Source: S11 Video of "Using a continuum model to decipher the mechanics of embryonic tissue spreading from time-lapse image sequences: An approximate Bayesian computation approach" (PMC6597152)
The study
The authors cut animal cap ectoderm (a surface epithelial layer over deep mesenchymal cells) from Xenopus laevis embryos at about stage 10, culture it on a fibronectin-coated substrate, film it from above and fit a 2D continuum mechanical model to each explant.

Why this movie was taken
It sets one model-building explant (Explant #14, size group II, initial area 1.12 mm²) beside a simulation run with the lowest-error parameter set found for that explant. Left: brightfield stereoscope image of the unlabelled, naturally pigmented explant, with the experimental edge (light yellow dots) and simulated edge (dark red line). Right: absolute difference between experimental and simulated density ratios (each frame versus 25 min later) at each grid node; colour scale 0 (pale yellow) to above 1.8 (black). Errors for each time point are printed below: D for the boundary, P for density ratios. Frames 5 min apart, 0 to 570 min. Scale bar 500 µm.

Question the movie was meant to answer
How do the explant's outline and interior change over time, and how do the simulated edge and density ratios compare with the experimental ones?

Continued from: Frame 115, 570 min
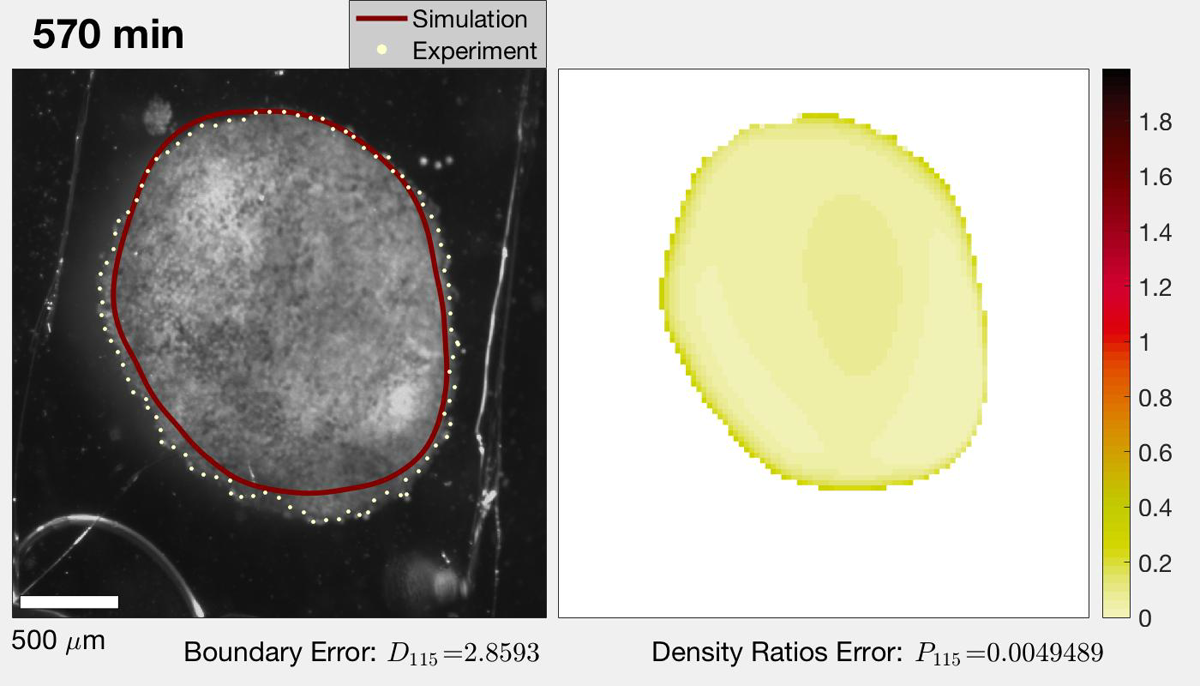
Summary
Animal cap ectoderm on fibronectin is thought to spread because deep cells grip the substrate and crawl outward at the margin, while adhesion and tension hold the sheet together. The model reduces this to edge traction, tissue elasticity and substrate adhesion. This explant's footprint grew about 7% in the first 25 min, then nearly stalled until about 110 min while the model tissue moved ahead. Its margin then surged at 50–60 µm per hour, about twice the model's pace, and had nearly caught up by 225 min. It kept roughly the model's average pace until about 375 min, unevenly around the edge, then sped up and led almost all round by 525–570 min, when a dim, lobed fringe extended beyond the pigmented sheet. The footprint grew about 2.3-fold, against 2.1-fold for the model. Pigment patches separated but kept their order, so the sheet stretched without visible tearing. Stretch was not uniform: the centre expanded most at 75–150 min and again after 375 min, and the outer tissue most at 150–300 min. Cell flattening and intercalation probably contributed, but single cells were not resolved.

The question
The movie answers this partly. The outline changes from a cornered oval to a larger, rounder one with a lobed margin. The simulated edge leads at 75–150 min, fits best near 250–300 min (D about 1.34–1.44), then trails at 450–570 min (D rising to 2.86). The printed D of 2.37 at 0 min does not fit the overlapping outlines, so I would not use it as a starting error. Debris on the dish slides about 45 µm toward the explant's lower end by 570 min, so the apparent lead below and lag above are exaggerated. Interior mismatch stays below about 0.1 (P 0.0038–0.0067), with the rim worst and a faint central oval from 400 min. Absolute error hides its sign, but pigment there spreads about 6–7% per 25 min while the model outline grows about 2.5%, so the tissue centre probably thins faster. Low P is weak support for the model, since the comparisons are short, small differences accumulate, and late maps omit tissue beyond the simulated edge.

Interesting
1. The margin pauses from about 25 to 110 min. Marginal cells may need time to build adhesions, or tension in the cut sheet may hold the edge. The pause is clear, its cause uncertain; the explant in S12 Video spreads without such a stall, so it is not universal. Traction force microscopy from plating, with integrin blocking or low-dose myosin inhibition, could separate these.

2. A dim, scalloped fringe appears late, strongest at the lower end. Deep cells may be crawling past the epithelium in groups; thinned epithelium or shed cells are alternatives. I am confident of the fringe, moderately of its cellular origin. Confocal imaging with mosaic membrane labels and separate deep and superficial lineage tags would test this.

3. The site of fastest stretch shifts between centre and outer tissue. Edge traction fits the outer-led phase, while the late centre, gaining about 22% in area in 75 min against 6–7% farther out, suggests active central thinning by flattening or radial intercalation, or softening there. I am confident of the pattern in the pigment, not of its cause; a change in surface curvature could contribute early. Side-view imaging of thickness, cell tracking in both layers and blocking intercalation, for example through the C3a signal that guides it in the embryo [PMC4865533], would help.

